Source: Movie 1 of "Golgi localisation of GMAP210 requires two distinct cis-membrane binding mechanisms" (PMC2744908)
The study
GMAP210 is a long coiled-coil protein of the Golgi apparatus. The authors express fluorescently tagged pieces of it in cultured human RPE1 cells (hTERT-immortalised retinal pigment epithelium) and use fixed-cell and live imaging to study which parts of the protein bind which membranes.

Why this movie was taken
To follow the N-terminal domain (amino acids 1-375) in living cells. A cell line stably expressing GT-GFP (the membrane-anchoring part of galactosyltransferase fused to GFP, which labels the trans/medial Golgi) was transfected with the N-terminal domain fused to DsRed (Nter-DsRed). No drug treatment is mentioned. After a title card, there are three labelled panels: left, NterDsRed in grey; middle, GTGFP in grey; right, merged, with Nter-DsRed red and GT-GFP green. Images were taken every 20 s at 37°C on a wide-field microscope; the printed clock reads 300 s in the last frame. No scale bar is visible in the frames supplied.

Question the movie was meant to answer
Where is the N-terminal domain relative to the Golgi marker in a living cell, and does its distribution change over time?

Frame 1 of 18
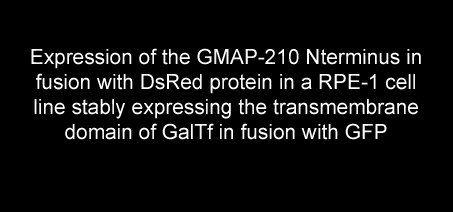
The system is the Golgi apparatus of a living human RPE1 cell, a stack of cisternae that in interphase mammalian cells is usually joined into a ribbon beside the nucleus, near the centrosome. It receives cargo from the ER at its cis side, and enzymes such as galactosyltransferase modify that cargo in the later cisternae. GMAP210 is a long coiled-coil golgin, placed by other work mainly at the cis side, where it is thought to tether incoming vesicles. In those studies its C-terminal region anchors it to Golgi membrane through Arf1, while its N-terminus carries an amphipathic, lipid-packing-sensing motif that favours small, highly curved membranes.

The experiment separates the two ends. Nter-DsRed (residues 1-375) lacks the C-terminal anchor, so its position should report what the N-terminal domain can bind by itself, while GT-GFP marks the trans/medial cisternae. Overlap or close apposition would suggest Golgi-associated binding, scattered puncta would suggest vesicles or other carriers, and a diffuse signal would suggest a mostly cytosolic pool. Overexpression, or DsRed's tendency to oligomerise, could also alter the pattern.

This frame is only the title card naming the two constructs and the cell line, so the state of the Golgi and the location of the domain are not yet known.

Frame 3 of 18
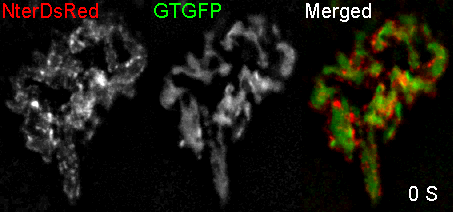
The N-terminal domain reaches the Golgi without GMAP210's C-terminal anchor. At 0 s, Nter-DsRed traces the same branching, looped ribbon that GT-GFP outlines, including its long tapering extension, with little signal in the surrounding cytoplasm. This argues against a mostly cytosolic pool, although contrast scaling could hide a dim one. The ribbon itself looks extensive and unfragmented, so expressing the domain has not grossly dispersed this Golgi.

The two proteins nevertheless occupy the ribbon differently. GT-GFP fills the cisternae fairly smoothly, whereas Nter-DsRed is granular, with bright puncta mainly along the margins of the GT-GFP elements and a few patches of overlap. The domain is therefore probably concentrated on cisternal rims, neighbouring cis elements or closely attached vesicles, as a curvature-sensing motif would predict. Wide-field imaging cannot separate these, and DsRed clustering could brighten some puncta. One time point cannot show whether the puncta move or exchange.

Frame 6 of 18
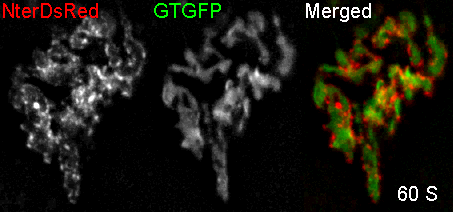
The N-terminal domain stays on the Golgi for the whole minute, but its fine arrangement changes faster than the ribbon beneath it. GT-GFP keeps the same main branches and tapering extension, with slow bending and thinning of some arms, as expected of a living ribbon. Along its margins, about half of the brightest Nter-DsRed puncta have no counterpart at the next 20 s time point, while the rest can be matched within the slowly shifting ribbon. Beads and short arcs form new patterns, often curving around GT-GFP elements.

This strengthens the idea that the domain sits on rims or closely attached vesicles. The turnover could reflect vesicles arriving and leaving, the domain exchanging with a dim cytosolic pool, or rims shifting; 20 s sampling cannot separate these, and small focus changes may add to the apparent sharpening at 60 s. One very bright punctum persists almost in place with little GT-GFP of its own, so it is probably a long-lived cluster, perhaps a DsRed aggregate. No clear carriers leave for the distant cytoplasm.

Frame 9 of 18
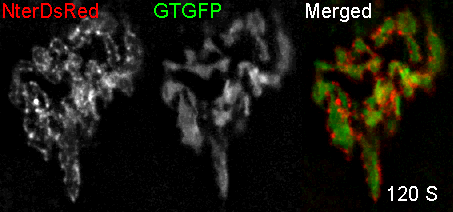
The N-terminal domain keeps renewing its pattern at the Golgi edge while staying on the same ribbon, which looks like a steady state rather than progressive recruitment or release. By 120 s, Nter-DsRed draws clearer beaded outlines: two roughly parallel rows flank one curved arm, and beads line the margins of the broad GT-GFP element and the tapering extension, leaving their interiors dim. Coverage of whole cisternal faces should fill broad elements seen face-on, so this favours rims or vesicles held beside them. A small focus shift may have sharpened the outlines. The crowded central ribbon still shows overlap, probably because stacked or tilted elements project onto one another.

Around half of the bright beads still lack a counterpart at the next time point, whereas GT-GFP-bearing cisternae bend and change outline only modestly. One exception is the base of the tapering extension, where GT-GFP dims from 100 s; the link there may be thinning or leaving focus. Fast exchange at a slower-changing membrane scaffold would explain the beads, but vesicle turnover and protein exchange remain indistinguishable. The brightest punctum persists nearly in place, unlike many of its neighbours.

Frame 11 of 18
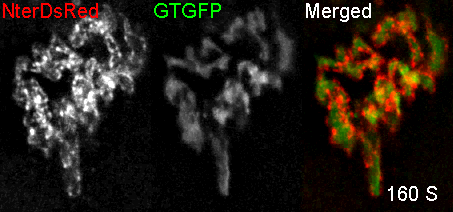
The N-terminal domain still renews its pattern at the Golgi edge. At 140 s, Nter-DsRed draws a nearly continuous line along the margin of the central gap, which largely breaks into beads 20 s later, so its arrangement still turns over within one sampling interval. GT-GFP changes less: its main arms persist, though one curved arm thins where it meets the ribbon, perhaps partly by leaving focus.

Beads are denser over the half of the broad GT-GFP element facing the central ribbon, while its centre stays as dim relative to the margins as before. Strict confinement to the outer rim is therefore less likely; vesicles or neighbouring cis membranes above or below could explain it. The tapering extension remains mostly edged.

The whole Nter-DsRed signal looks brighter by 160 s, but the dark background beyond the Golgi lifts with it, so a change in display scaling is likely and recruitment is not established.

The persistent punctum is still the brightest spot, but it now exceeds the average ribbon signal by about 2.8-fold instead of about 4-fold. It may be losing protein, or the ribbon may be gaining it; either way it remains in place, so a slowly changing cluster is still possible.

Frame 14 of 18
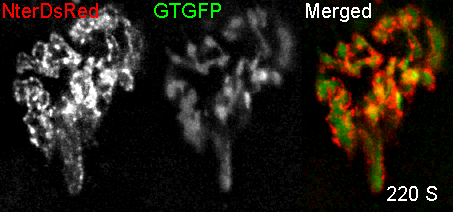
The Golgi ribbon now remodels more visibly, and the N-terminal domain redraws its edges as it does. GT-GFP shows a cleft between the broad element and its rounded upper end, where a strand had joined them around a small window, and by 220 s the central arch has separated into narrow strands. A slim GT-GFP-rich element, present beside the central ribbon from the start, narrows and brightens until it matches the brightest node by 220 s, probably a cisterna turning edge-on. Bending, tilting or loosening of links could each explain this; wide-field images cannot show whether membrane continuity breaks.

Nter-DsRed forms beaded loops around several of these elements by 220 s, while individual beads still change between time points. The broad element's lower centre stays dim, but beads remain over the half facing the central ribbon, so rims or adjacent vesicles explain one side better than the other. The Nter-DsRed signal varies along with the background, probably through display scaling or focus, so it gives no measure of recruitment. At 180 s a thin Nter-DsRed-positive tip projects beyond the tapering extension, but it is gone by 200 s; whether it retracted, detached or left focus is unknown.

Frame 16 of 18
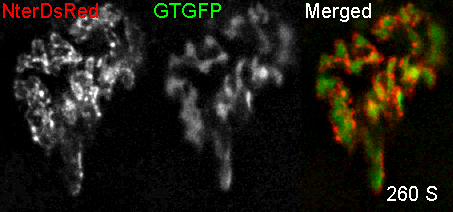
The N-terminal domain keeps redistributing along the Golgi while the ribbon nearly holds its shape. At 240 s two parallel Nter-DsRed rows flank a narrow GT-GFP strand in the central ribbon, and by 260 s they have become a shorter closed outline. Such paired rows fit binding at rims or to vesicles alongside them.

The tapering extension, beaded around its margin at 220 s, carries a nearly continuous line along its outer side by 260 s. The slim GT-GFP element persists with Nter-DsRed on its inner side, toward the central ribbon, and beyond its lower end. Because the offsets point in opposite directions on these two elements, a uniform misalignment of the two channels cannot explain both. Tilted stacks could show a cis side apart from the GT-GFP cisternae, or beads could be unevenly distributed, so rim binding is not the only reading.

Nter-DsRed looks dimmer overall while GT-GFP changes little. Display scaling, bleaching, defocus or some release could explain this, but the domain shows no obvious accumulation in the surrounding cytoplasm, so wholesale dissociation is unlikely.

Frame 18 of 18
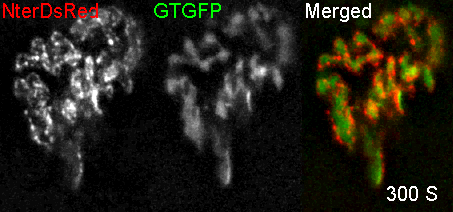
The N-terminal domain ends the recording where it began, on the Golgi, with its fine pattern still turning over. Nter-DsRed brightens at 280 s but is almost as dim again at 300 s as at 260 s; these swings probably come from focus or display scaling, so they show neither lasting release nor renewed recruitment. By 300 s its beads beside the slim GT-GFP element have merged into a bright, nearly continuous line, offset toward the central ribbon, while the line on the tapering extension stays on the opposite side. The broad element narrows, and its lower part is again beaded at the edges with a dim interior. One punctum beside the upper gap persists through all three time points, so some sites outlast the general turnover.

GT-GFP fades along the link between the bright node and the hooked arm, leaving the arm's tip looking separate; the link may have thinned, broken or left focus.

Over 300 s, residues 1-375 stay Golgi-associated, with most bright beads at the margins of GT-GFP cisternae. The whole Golgi glides slowly in one direction, and both proteins move together, which could be cell or stage movement. Rims, attached vesicles and neighbouring cis membranes all remain possible; the movie cannot identify which membrane is bound.

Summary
The Golgi ribbon is a slowly remodelling membrane scaffold, and the N-terminal domain of GMAP210 concentrates at its edges in a faster-changing pattern. GT-GFP fills the trans/medial cisternae fairly smoothly. Nter-DsRed lacks the C-terminal anchor, yet from 0 s it forms beads and short arcs beside these cisternae, with overlap in the crowded central ribbon. Throughout, roughly half of the brightest beads have no counterpart 20 s later, while the main GT-GFP branches persist. Beaded outlines with dim interiors are clear at 120 s; from 160 s beads also lie over the half of the broad element facing the central ribbon, while its centre stays mostly dim. By 220 s the ribbon has changed more, with a cleft in the broad element and narrow central strands, and beaded loops surround several elements. Nter-DsRed looks brighter from 160 s, but its background lifts too, so this is probably display scaling, with some focus change, and cannot be read as recruitment. At 300 s the domain is still on the Golgi, consistent with continual exchange or vesicle turnover.

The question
The movie answers this partly. In this one cell, the N-terminal domain stays closely associated with the Golgi throughout; about three-quarters of its brightest beads lie at the margins of GT-GFP elements, which make up about half of the Golgi area (frames 3, 6, 9, 14 and 18). Its overall distribution is stable, with no obvious shift into the cytoplasm or distant carriers, whereas its fine pattern changes between 20 s time points (frames 6, 11 and 18). The movie does not show whether the domain binds cisternal rims, attached vesicles or neighbouring cis membranes, because wide-field images blur depth and no cis or vesicle marker is present. In other work on RPE1 cells, residues 1-375 with a GFP-type tag also gathered in a perinuclear region, and a probe carrying the same lipid-packing motif labelled areas rich in small vesicles by electron microscopy (PMC4961469). DsRed clustering is therefore probably not needed for targeting, though it could still shape the puncta here. The movie does not distinguish protein exchange from membrane movement, or exclude effects of overexpression.

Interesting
1. Beads turn over while the ribbon persists. Vesicles may be tethered and released, or the domain may exchange with a dim cytosolic pool. I am confident that the bead pattern changes faster than the ribbon, not of the cause; focus changes contribute a little. Subsecond imaging, FRAP with a monomeric tag, and mutation of the lipid-packing motif would help separate these.

2. Labelling is sometimes one-sided: by 300 s a bright, nearly continuous Nter-DsRed line lies on the inner side of the slim GT-GFP element, while the line on the tapering extension lies on the opposite side. A uniform channel shift cannot produce both, so these are probably tilted stacks showing a cis side, or uneven rim binding; confidence is moderate. Three-dimensional super-resolution imaging with cis and trans markers, or correlative electron microscopy, would test it.

3. GT-GFP dims at the base of the tapering extension from about 100 s and stays dim. The tip also shifts between 60 and 300 s, but more than half of that shift is the whole Golgi gliding the same way, so true shortening is small at most. The extension may be losing a membrane link or tilting out of focus; confidence is low. Fast z-stacks with labelled microtubules would test retraction, and photobleaching GT-GFP would test continuity.

